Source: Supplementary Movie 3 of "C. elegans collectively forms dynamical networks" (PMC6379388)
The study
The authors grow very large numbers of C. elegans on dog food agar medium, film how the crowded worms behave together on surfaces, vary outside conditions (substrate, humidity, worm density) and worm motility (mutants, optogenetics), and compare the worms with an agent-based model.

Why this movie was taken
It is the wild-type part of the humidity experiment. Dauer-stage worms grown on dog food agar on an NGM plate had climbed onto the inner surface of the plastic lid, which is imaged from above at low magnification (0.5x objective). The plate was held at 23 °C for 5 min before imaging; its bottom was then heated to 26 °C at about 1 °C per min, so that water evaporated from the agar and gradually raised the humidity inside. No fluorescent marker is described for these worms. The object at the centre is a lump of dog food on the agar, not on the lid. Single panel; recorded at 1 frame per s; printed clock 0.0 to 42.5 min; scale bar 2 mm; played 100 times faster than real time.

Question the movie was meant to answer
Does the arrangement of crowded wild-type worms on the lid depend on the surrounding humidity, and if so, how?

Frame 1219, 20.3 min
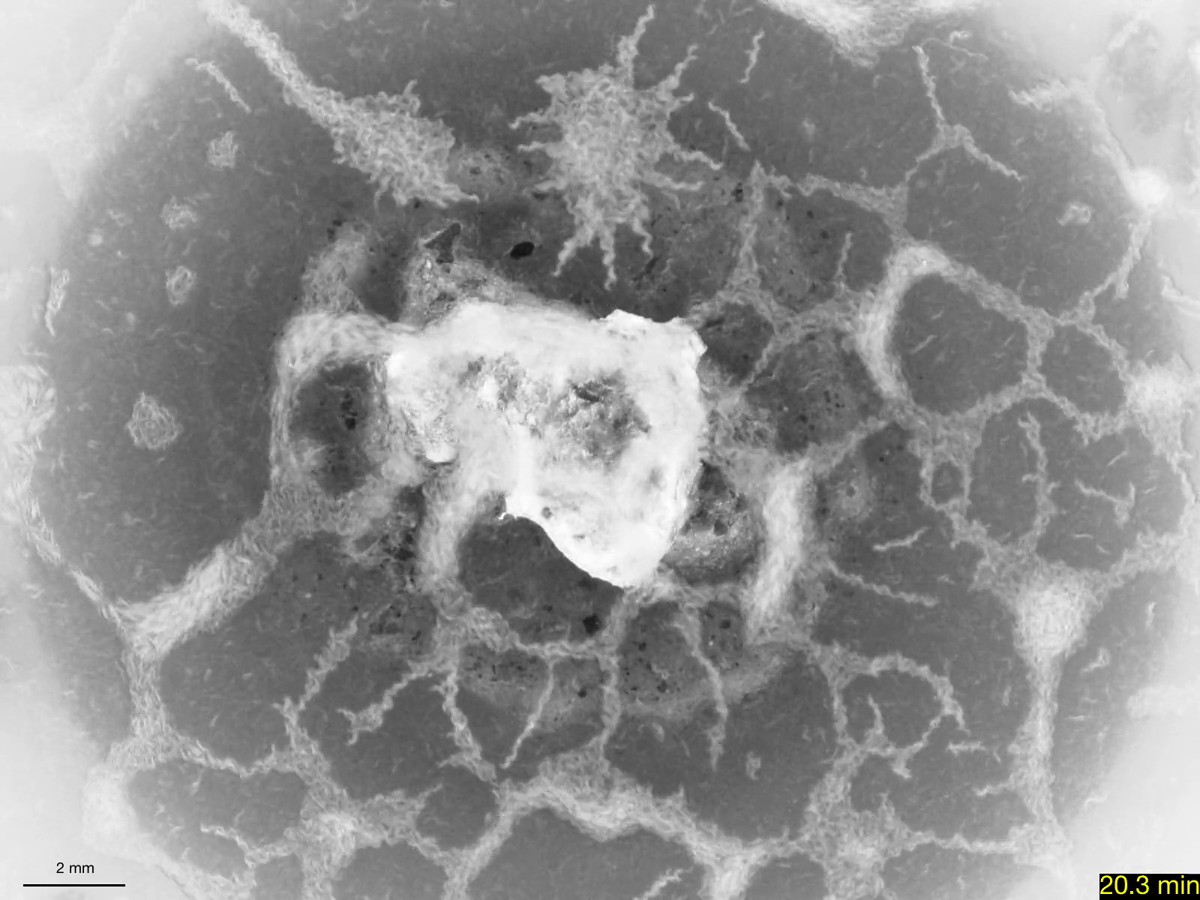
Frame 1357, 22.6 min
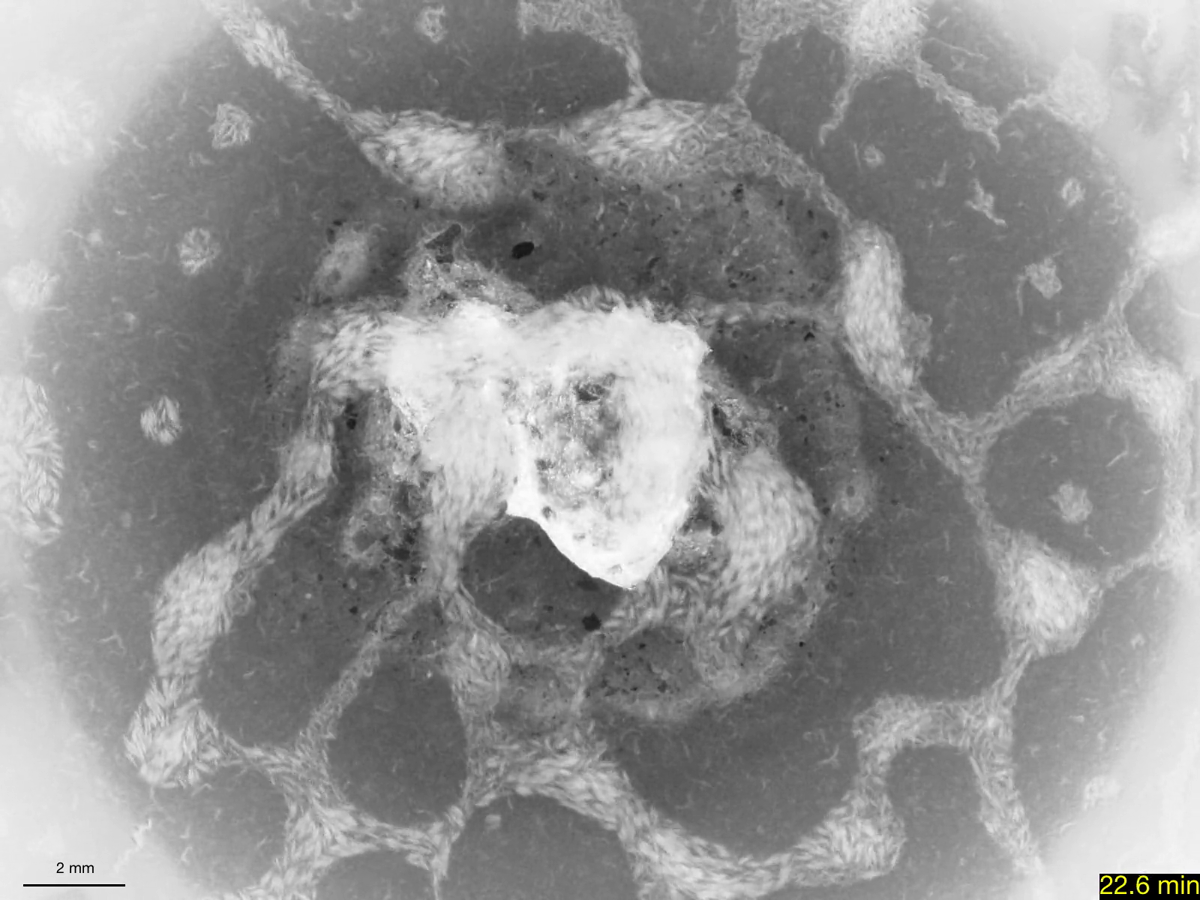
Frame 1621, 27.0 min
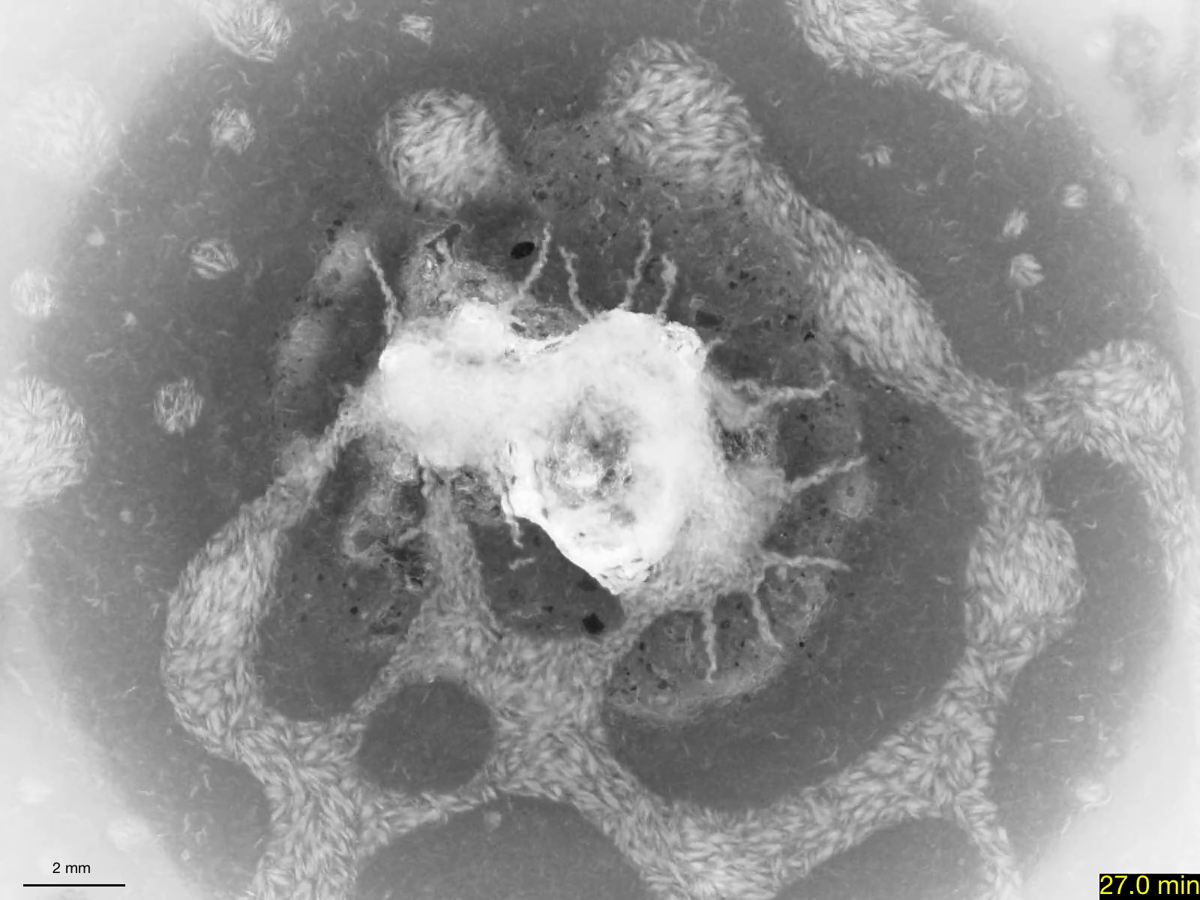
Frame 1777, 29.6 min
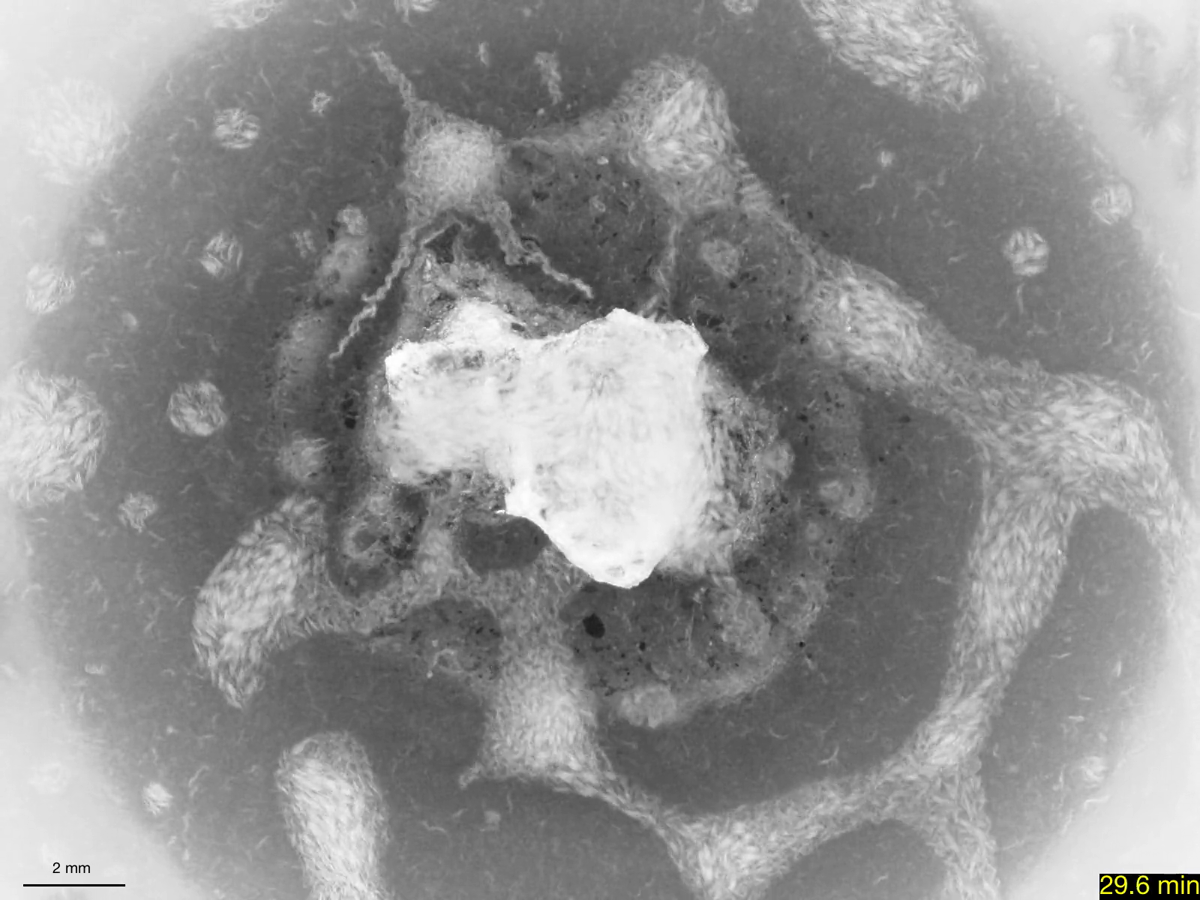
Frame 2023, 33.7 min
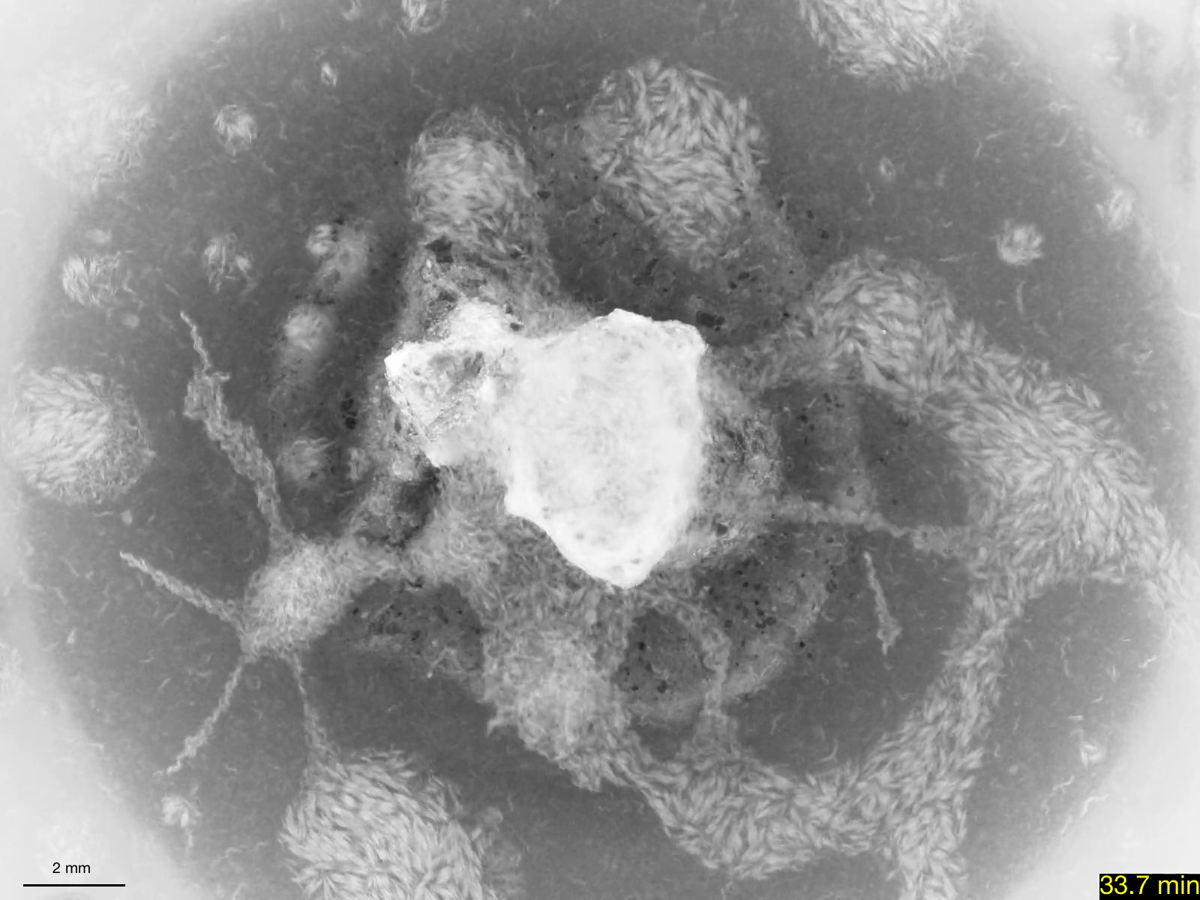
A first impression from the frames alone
Near-synchronous release of a quiet worm mass, faster than crawling could spread it. Seen: the mass keeps coarse packet texture and a smooth edge to about 26.6 min. It then turns fine-textured on lobes about 7 mm apart within roughly 10 s (earlier note), and by 27.0 min about a dozen kinked twigs ring much of its perimeter while outer bundles stay coarse and smooth. Established: in feeding swarms very low oxygen speeds worms up. Inference: at near crawling speed, contact relay would need far longer than 10 s, so a cue shared inside the crowd is likely. Candidates are low oxygen, high CO2, a released chemical, a mechanical jolt through the connected mass, or heat and moisture from the lump below. A humidity change across the whole lid should have released the outer masses too.

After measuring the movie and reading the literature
Quiet worm clumps erupt one after another
In one film, smooth clumps of crowded worms suddenly fray into writhing branches within seconds, one clump after another; in 5 of 9 separate clumps a branch from active worms had just touched or come close, and in 4 none was seen.

Untested first: nothing here measures gas, water film or touch, and the one numerical test of spread by distance failed its own control. Cause therefore stays open.

The observation stands. Near 26.7 min the coarse, smooth-edged mass at the food lump turns to fine wriggling texture and sends out twigs. Movement is flat until frame 1601, then nearly doubles by 1616, while outer bundles do not change and brightness does not step. The left shoulder and inner right lobe switch at 1606 and the outer lobe at 1611. This covers about 7 mm in 5-15 s, well above the crawling speed of 0.087 mm/s, though the middle is hidden.

It is one episode of three in this mass, and part of a larger habit of this plate. The first reader argued that relay by contact would be too slow. That does not follow, because a signal handed between touching bodies can outrun them. But my check does not establish contact relay either. Of nine separate clumps, two were clearly touched just before fraying, three had an active twig within about 0.5 mm, and four had no contact in view. The best case is the bottom bundle: its first fine patch is where the twig lands, and its far lobe follows 20-30 s later. The worst is the top bundle: tied to the active centre for about two minutes, it stayed quiet, then frayed whole just after the tie parted. Contact is thus neither sufficient nor seen every time.

I favour local spread by contact or a short-range cue, at about 45%. A cue building up within each clump is next, at about 30%; whole bundles switching within one 5-s sample suits it. A change in the water film is also possible. A whole-lid humidity step or a knock fits poorly, since neighbours differ.

Light on touch neurons frays bundles similarly, showing that rousing worms is enough. The mec-4 plate had only small events, largest cluster 15 blocks against 170, but had at least one. With one plate each, unequal contrast and unmeasured humidity, it says little about touch.

The paper notes fluctuating aggregates, and leaves light-induced collapse unstudied. Its wild-type stills stop at 17.4 min in Fig. 2 and at 20.8 min in Supplementary Fig. 2, neither showing an eruption. I found no report of this elsewhere in a limited search. What would settle it: more wild-type plates, blinded contact scoring at 1 frame/s with chance-contact controls, and clamped gases.

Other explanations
(a) Cue shared inside each clump (low O2, high CO2, chemical), about 30%: for, whole bundles switch within one sample (top bundle; 4 mm of the right vertical), 4 of 9 without visible contact, and repeated eruptions of the largest mass; N2 speed depends on O2; against, staggered order along the bottom bundle and the arc. No gas was measured. (b) Surface-tension change as a clump dries or a wet bridge forms, about 12%: right vertical bundle, and the arc, look compacted one sample before fraying. (c) Heat or moisture from the lump, about 5%: two of three central episodes start at the lump, but far bundles also erupt. (d) Knock or heater step, about 4%: neighbours do not respond together and no shift is seen; no heater record exists. (e) Whole-lid humidity step about 3%; imaging artefact about 1%.

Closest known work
Nearest opened: PMC6379388 (source), same movie; bundles collapse and branch under light on touch neurons. Left as new: the same fraying without light, in sequence between clumps, on one plate. PMC12665682 (opened, passages): review; cites worm towers (Perez 2025, not opened) that respond to touch and extend arms; also lists humidity sensing as needing mechanosensory pathways, which confounds the mec-4 comparison. PMC7202895 (opened, passages): oxygen-set speed and swarming on food; no clump-to-clump eruption in the passages read. PMC6522220 and PMC10523214: abstracts only.

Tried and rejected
Activation hazard versus distance to active tissue: equally steep in quiet periods, so it failed its control and supports nothing. Per-pixel onset map marks twigs crossing bare lid; automatic kymographs scattered. First mec-4 metric was confounded by image jumps; corrected in a check, still one plate per genotype, different contrast, humidity not measured. mec-4 does have one eruption, so MEC-4 is not required; a mec-4 twig met a bundle at 1401-1421 without fraying it, but wild-type bundles also ignored contact, so this is no evidence for MEC-4. An earlier claim that a front was seen running down the right vertical bundle is withdrawn: all five windows switch together. Contact scoring was by eye and unblinded.

